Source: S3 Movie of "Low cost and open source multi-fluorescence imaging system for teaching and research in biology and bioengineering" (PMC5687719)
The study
The authors build a cheap imaging box (Raspberry Pi colour camera, 470 nm blue LEDs, acrylic filters) and try it on common assays with E. coli (TOP10) carrying fluorescent proteins, all excited by the same blue light and seen through one amber filter.

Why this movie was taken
It is a test on a microbial ecology assay. Liquid cultures of strains that differ in their fluorescent protein are mixed, diluted, and a 0.5 µl drop is put on LB agar in a petri dish. The proteins used are sfGFP (emission peak 510 nm, green), CyOFP1 (589 nm) and mBeRFP (611 nm, shown red elsewhere in the paper); colour marks which strain is present. The caption does not list the strains in this plate; three colours suggest all three, with yellow probably CyOFP1. Single view from above. Printed clock 0 to 243 h, 244 frames, so about 1 h per frame; time from plating to 0 h and temperature are not stated. No scale bar.

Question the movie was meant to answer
How do the size of the colony and the spatial arrangement of the labelled strains change over time, and can the system tell the strains apart?

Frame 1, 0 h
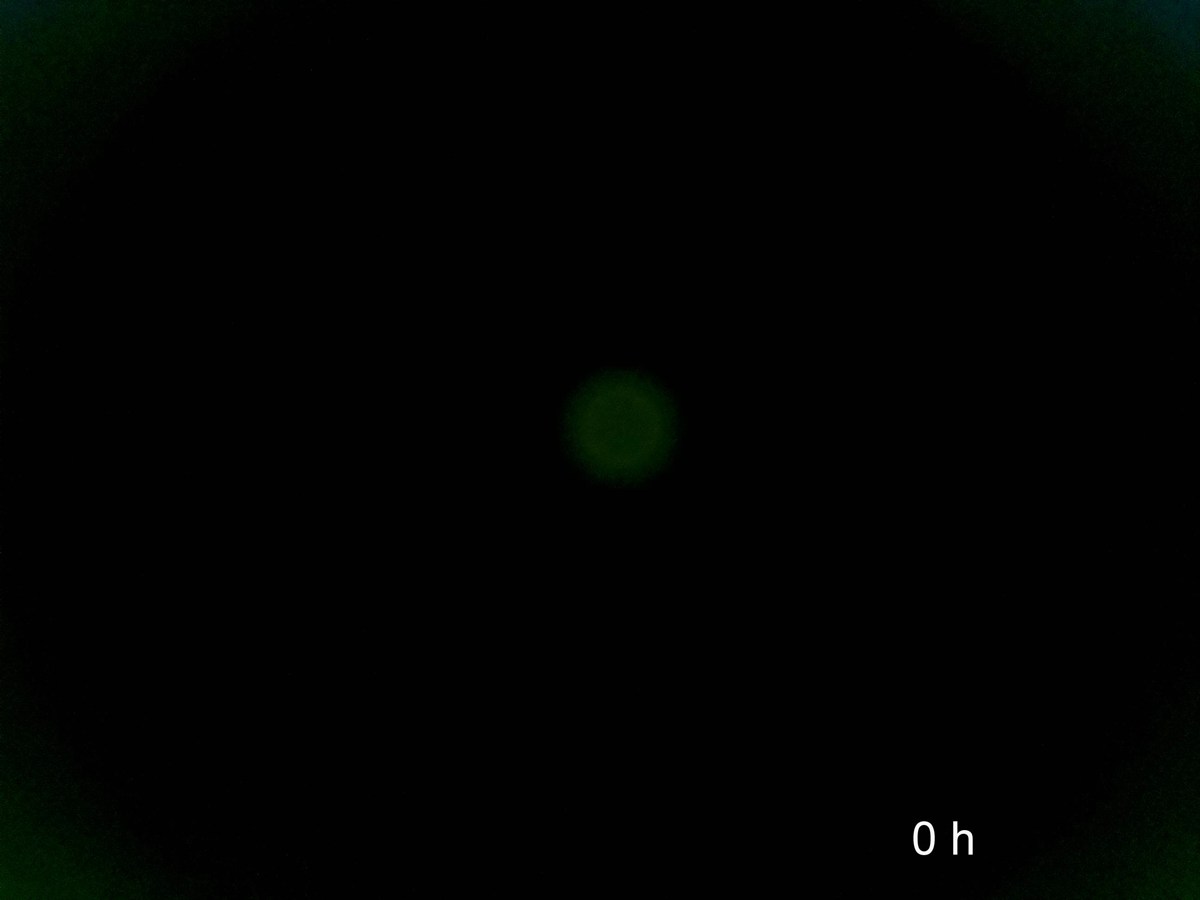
The system is a mixed population of *E. coli* TOP10 strains sharing one patch of LB agar. They should differ mainly in the fluorescent protein they make, so colour works as a heritable tag of ancestry. Cells on agar feed on nutrients diffusing from below, divide and push their neighbours outward. In other *E. coli* colonies, expansion soon depends on a thin, well-fed rim, where the few lineages at the edge found everything beyond it. Chance then separates an initially mixed population into single-strain sectors. The experiment asks whether this happens here, how far the colony spreads, and whether one blue light and one filter can tell the strains apart.

At 0 h the population is a round, continuous, very dim patch, with no sectors visible even when brightened. Its signal is mostly at sfGFP wavelengths, and in the outer rim it looks like sfGFP alone. The inner disc adds a weak longer-wavelength glow, strongest on a slightly brighter ring inside that rim, so CyOFP1 or mBeRFP cells are probably already present, finely intermixed. Their proteins may still be too scarce or immature to show clearly, since chromophores need time and oxygen to form. The ring may mark cells left at the drying drop's edge, with the rim being early outgrowth, but one frame cannot show this. Growth may already have begun, because the time since plating is unknown.

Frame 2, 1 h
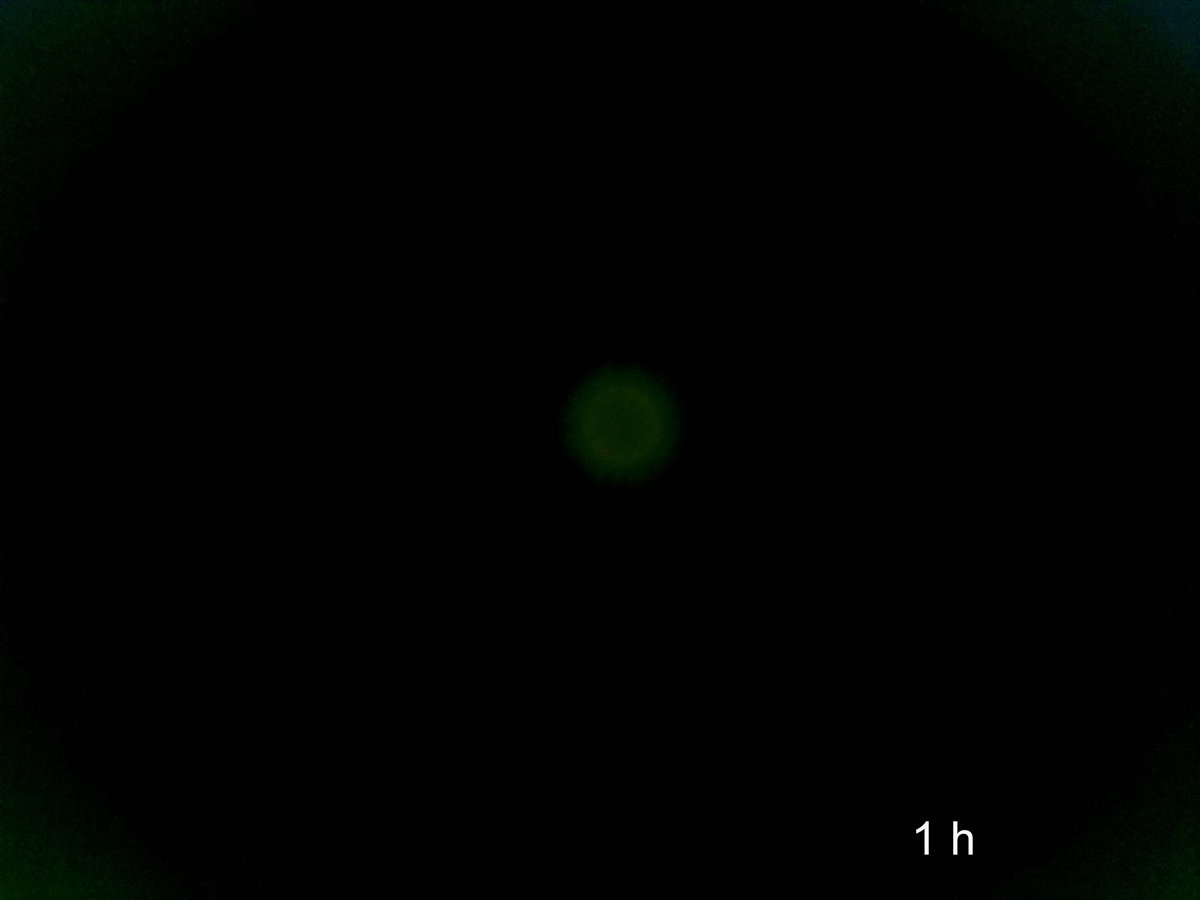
A second kind of cell may be starting to show within the founding population. A few small patches now emit at longer wavelengths than sfGFP, as CyOFP1 or mBeRFP would: the clearest is on the brighter ring, another lies nearer the centre, and a fainter tint runs along the opposite arc. None was visible an hour ago. These are probably local clusters of one strain whose protein has now accumulated and matured enough to stand out, since orange and red chromophores often mature more slowly than sfGFP. Local growth from a few founder cells could do the same. The signal is so weak that later frames must confirm it.

The patch has not measurably widened, so the cells' activity this hour is more likely filling in and protein synthesis than outward spread. The patches sit inside the rim, so they are not yet sectors, which would need lineages carried outward by an advancing edge.

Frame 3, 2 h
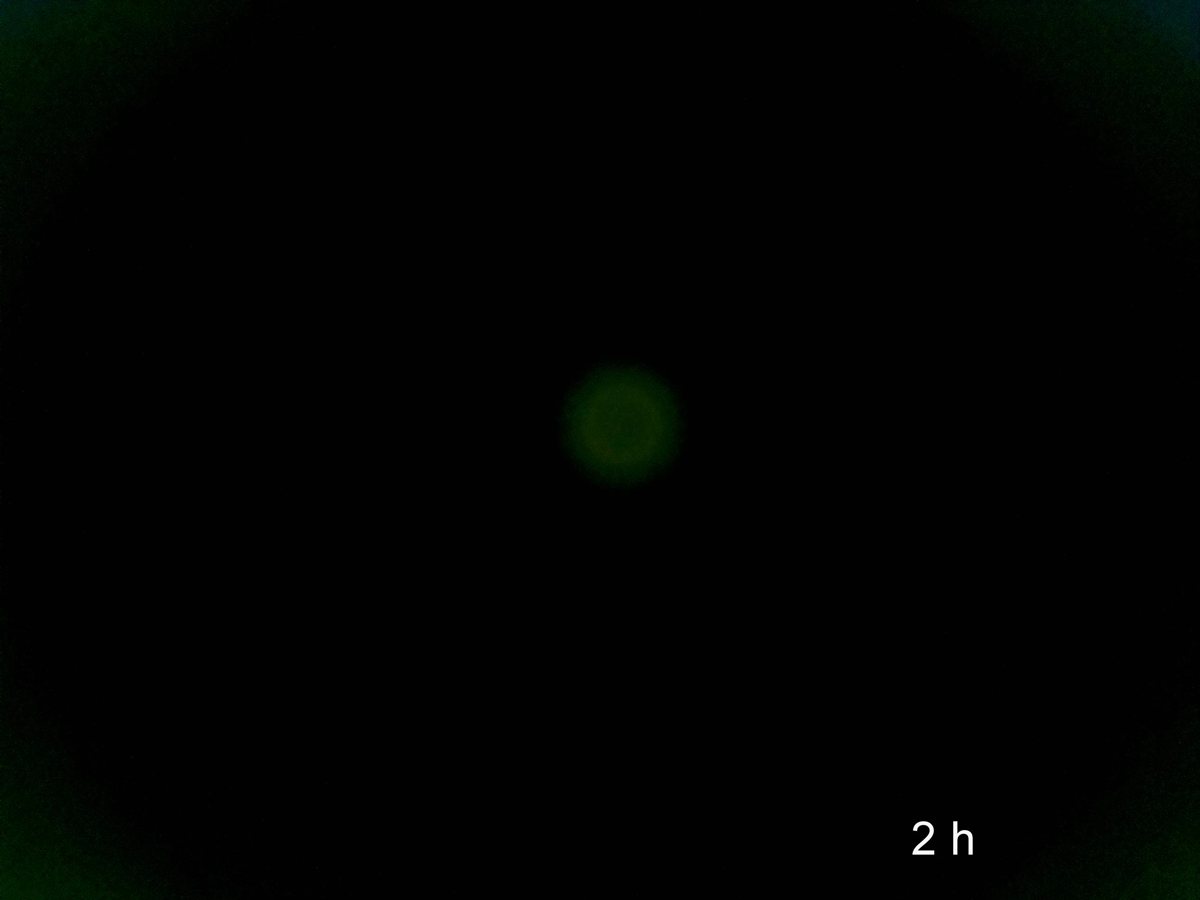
The mixed population is still building up where it was deposited, and a second kind of cell on its inner ring now looks more credible. The longer-wavelength patch seen on the ring an hour ago is in the same place, so it is less likely to be camera noise. A weak tint now follows more of the ring around it, while the spot nearer the centre is barely detectable and remains doubtful. This would fit CyOFP1 or mBeRFP cells that were left densely along the ring and are accumulating mature protein, but the signal is too weak to say which protein, or to separate more cells from brighter cells.

The outer rim still looks like sfGFP alone, and the patch is wider by no more than its blurred edge allows. Any growth is therefore mostly within the existing footprint, and no lineage has yet been carried outward as a sector.

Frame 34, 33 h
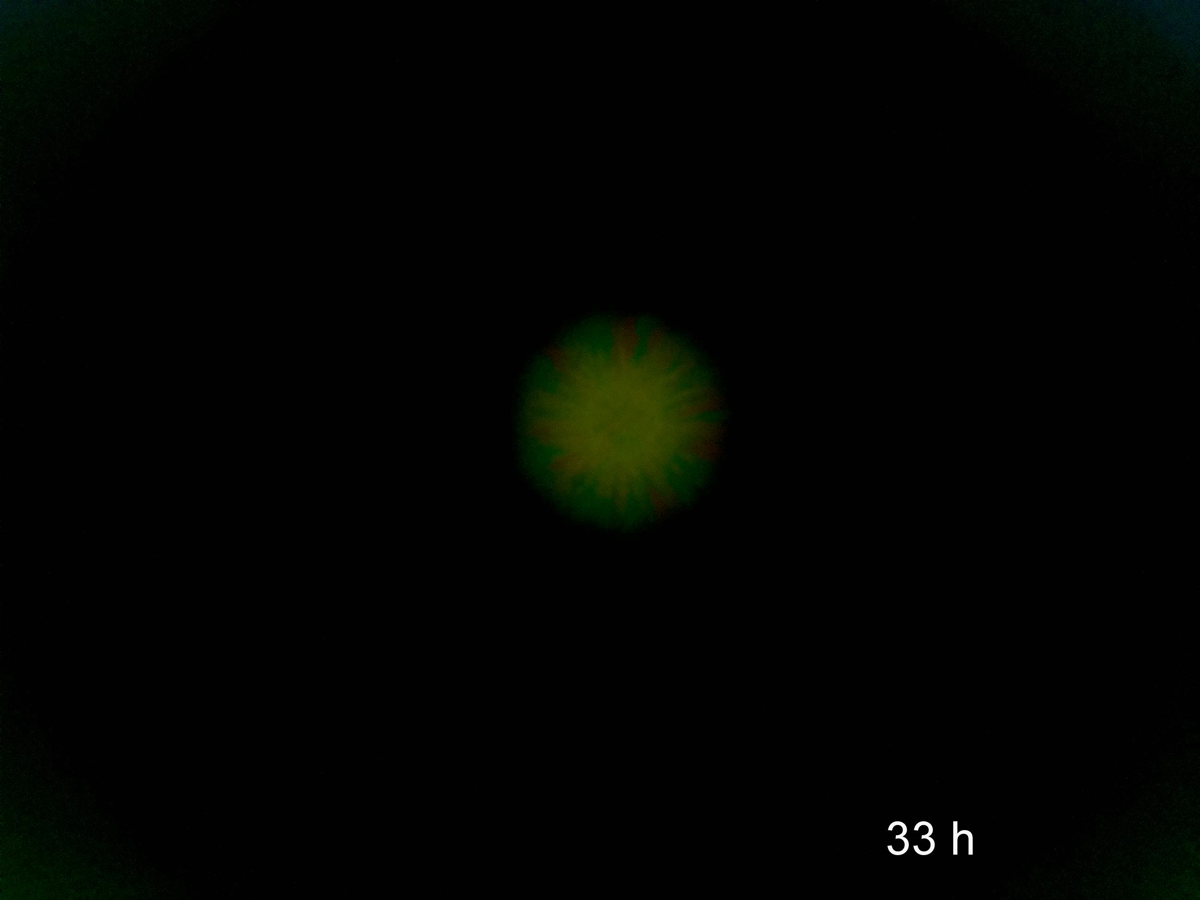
The colony has switched from building up in place to spreading, and its lineages are now separating. It widened to about 1.7 times its 2 h diameter, at a rate that rose by only about a quarter. That fits growth settling into a rim of fixed width; exponential growth throughout would have accelerated far more.

The founding area brightened and turned yellow early, so protein has accumulated there. This could be CyOFP1, or sfGFP and mBeRFP cells too finely mixed to resolve. A red sector, probably mBeRFP, first became apparent near 18 h. Several now alternate with sfGFP stretches, and narrow yellow rays start near the original edge. Each sector probably descends from a few frontier cells whose neighbours lost access to open agar by chance.

Because red sectors reach the edge, the early rim was probably not sfGFP alone; red cells may have been too dim to see. The mostly sfGFP-like rim could mean that strain holds more frontier, that sfGFP matures faster in young cells, or that a thin, dim layer of another strain does not yet show its true hue.

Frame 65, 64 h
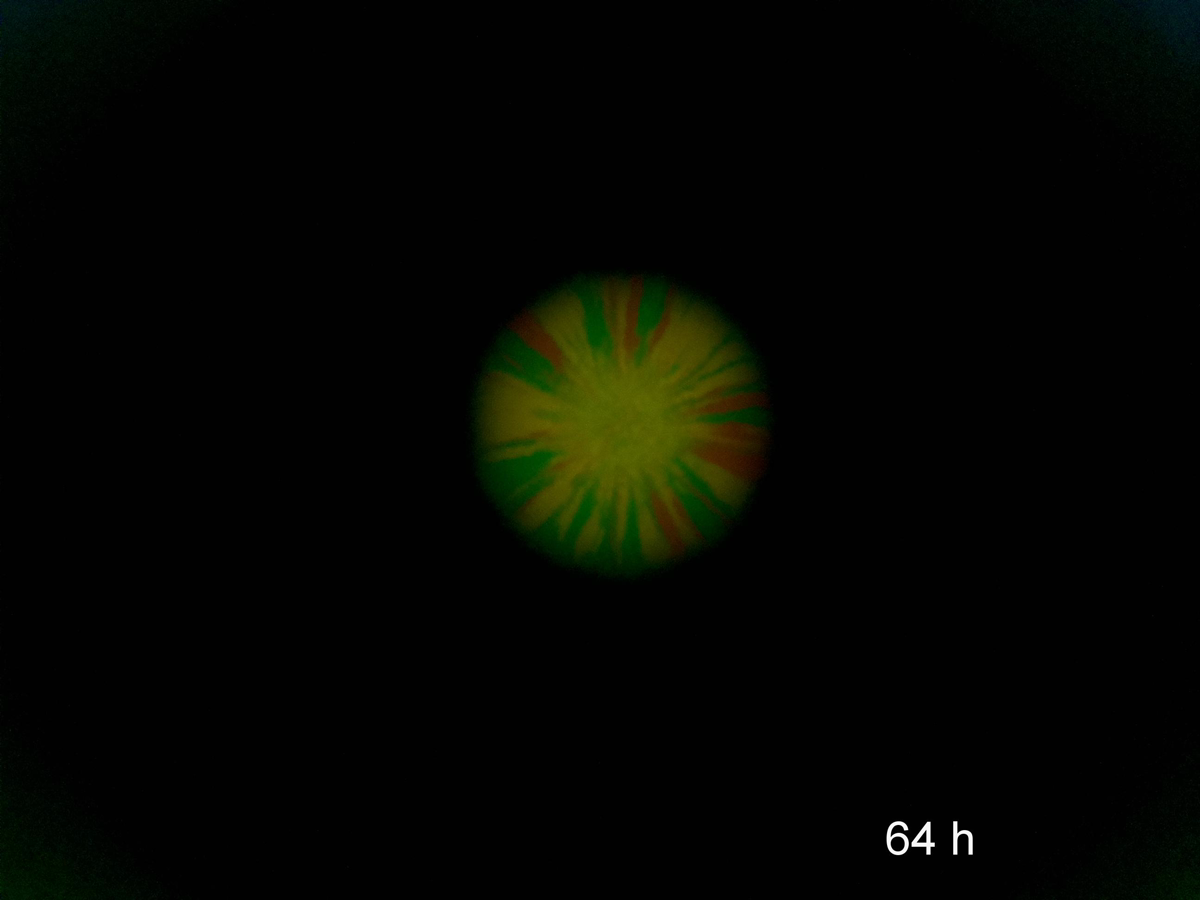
The colony keeps spreading from its edge, and its strains now hold clear territories. It widened about 1.4-fold since 33 h at almost the same steady rate as before, so nutrients have not visibly limited its frontier yet. The red sectors kept their bearings and lengthened outward, as expected if daughters settle beside their parents while only frontier cells claim new agar.

Broad, uniform yellow sectors now lie beside sfGFP and red ones. A fine mixture should have kept separating as it expanded, so these are probably CyOFP1 lineages; the yellow-green founding area may still be mixed. Parts of the 33 h rim that looked like sfGFP have turned yellow in place, so that rim was not mostly sfGFP: CyOFP1 cells were there before their colour developed. Slow accumulation or maturation could explain this, and so could a rim too thin for its longer-wavelength light to register. On the authors' plate of CyOFP1 alone, the colonies look yellow out to their edges, so slow maturation is not the only candidate. The dim greenish outermost edge shows that the effect continues. Strain shares are therefore best read behind the front.

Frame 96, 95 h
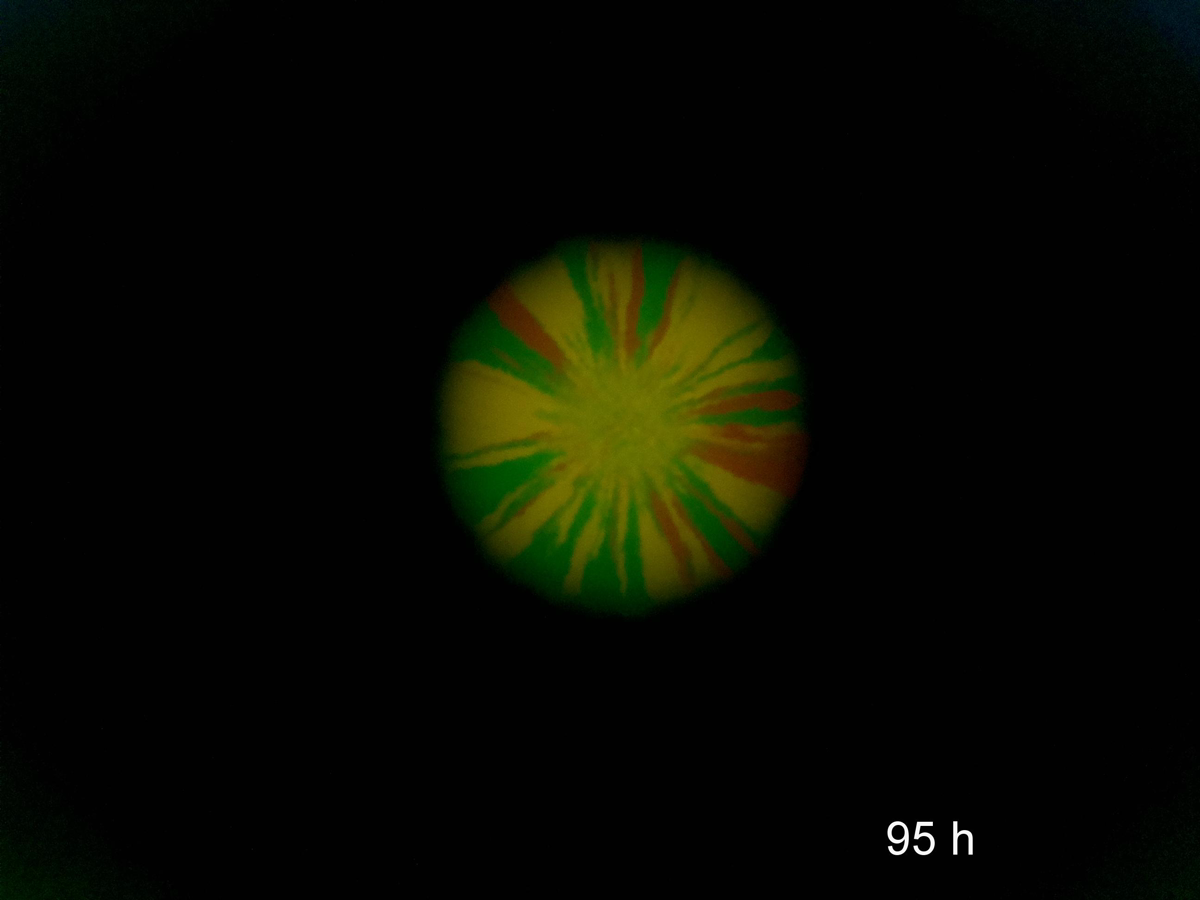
The colony is now mostly extending territories it had already formed, with few new lineages emerging at the front, and that front is slowing. It widened about 1.24-fold, and its edge advanced about a quarter less than in the previous equal interval, on every side. Nutrients or water at the edge may be falling, or incubation conditions may have changed; the movie does not report which.

Broad CyOFP1, sfGFP and mBeRFP sectors kept their bearings and widened roughly in proportion to the circumference. None is clearly invading its neighbours, so large differences in expansion speed between strains are unlikely. The jagged borders fit other *E. coli* colonies, where growing rods buckle and push neighbours sideways.

Narrow lineages are more exposed to chance. A thin CyOFP1 ray ends just short of the edge between sfGFP sectors, and one mBeRFP sector between sfGFP neighbours tapers almost to a point at the rim, so both may be getting cut off. The CyOFP1 tip advanced with the colony until recently, so delayed colour at the rim could still explain its gap. The founding area kept its yellow-green mottling, suggesting that its cells are locked in place behind the growing front.

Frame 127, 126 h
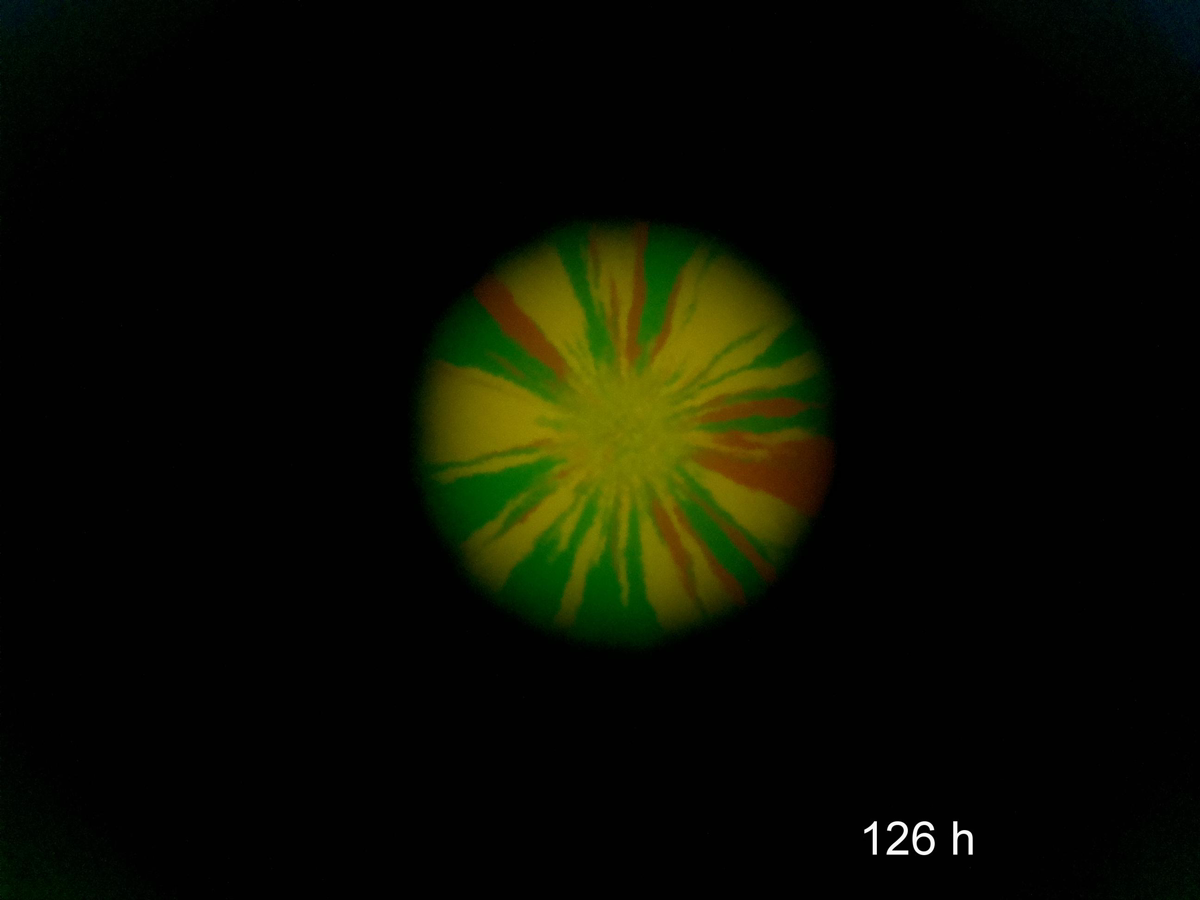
The colony is still expanding, but its front is slowing, and chance is now eliminating some narrow lineages. Its diameter grew about 1.13-fold, compared with 1.24-fold over the previous equal interval, so the edge advanced by roughly a third less. The slowing deepened through the interval, and by its end the front moved at about half its starting speed. Frontier cells may be short of nutrients or water, hindered by accumulated waste, or simply cooler; the movie cannot say which.

A thin CyOFP1 ray flanked by sfGFP barely lengthened while the edge moved well past it, so the two sfGFP stretches beside it have joined. Slow colour development alone should let the tip keep following the edge, so this lineage has probably lost its last frontier cells. A narrow mBeRFP sector enclosed by CyOFP1 has also closed off behind the edge. The mBeRFP sector that was tapering between sfGFP neighbours has shrunk to a thread that still reaches close to the rim.

Broad sectors of all three strains kept their bearings. The sfGFP strain's share of ground just behind the rim rose from about 30 to 35%, mostly by closing over thin lineages, which could be chance or a small advantage. Older borders and the mottled founding area barely moved, preserving a record of earlier lineages.

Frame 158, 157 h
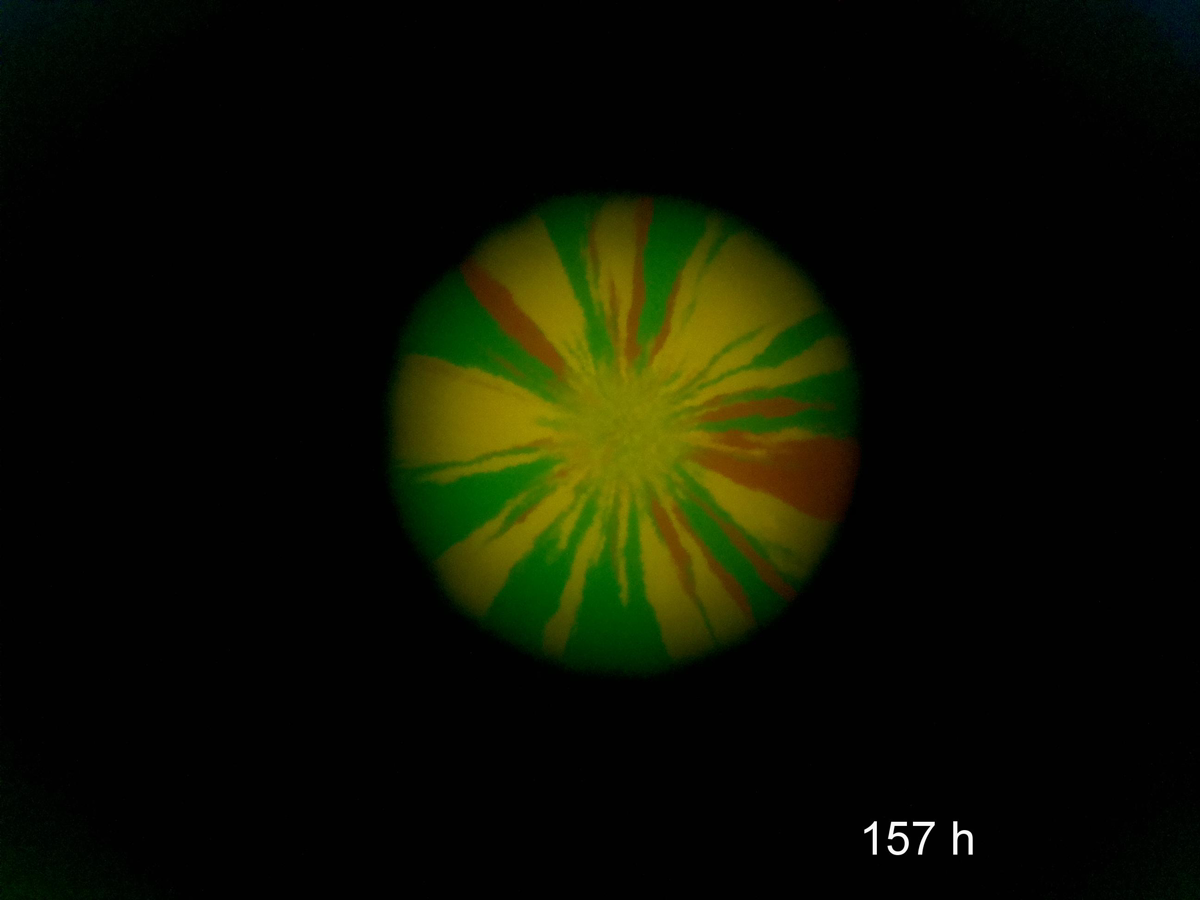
The frontier cells have recovered: the slowdown in my last note bottomed out and then reversed. The edge crept on at roughly a third of its fastest speed until about 132 h, then within about twelve hours roughly doubled its pace on every side and held it. Overall the colony widened about 1.13-fold again. Nutrients that had run out, or waste that had built up, should not recover so suddenly, so a temporary change in conditions, such as temperature or humidity, is the more likely cause of the dip.

Lineages that lost the front are staying behind. The thin CyOFP1 ray flanked by sfGFP still ends at the same point while the edge has moved farther away, strengthening the case that its frontier cells are gone. The mBeRFP thread between sfGFP neighbours now ends in a faint tip short of the edge, so it is probably being squeezed out, though delayed colour could hide survivors.

The sfGFP strain keeps gaining: it now holds about 39% of the ground just behind the rim, against about 35% before. Several of its broad sectors widened faster than the circumference, one of them at the expense of an mBeRFP neighbour. The broad mBeRFP sector kept its share, so any difference between strains must be small. Older borders and the founding area did not visibly rearrange.

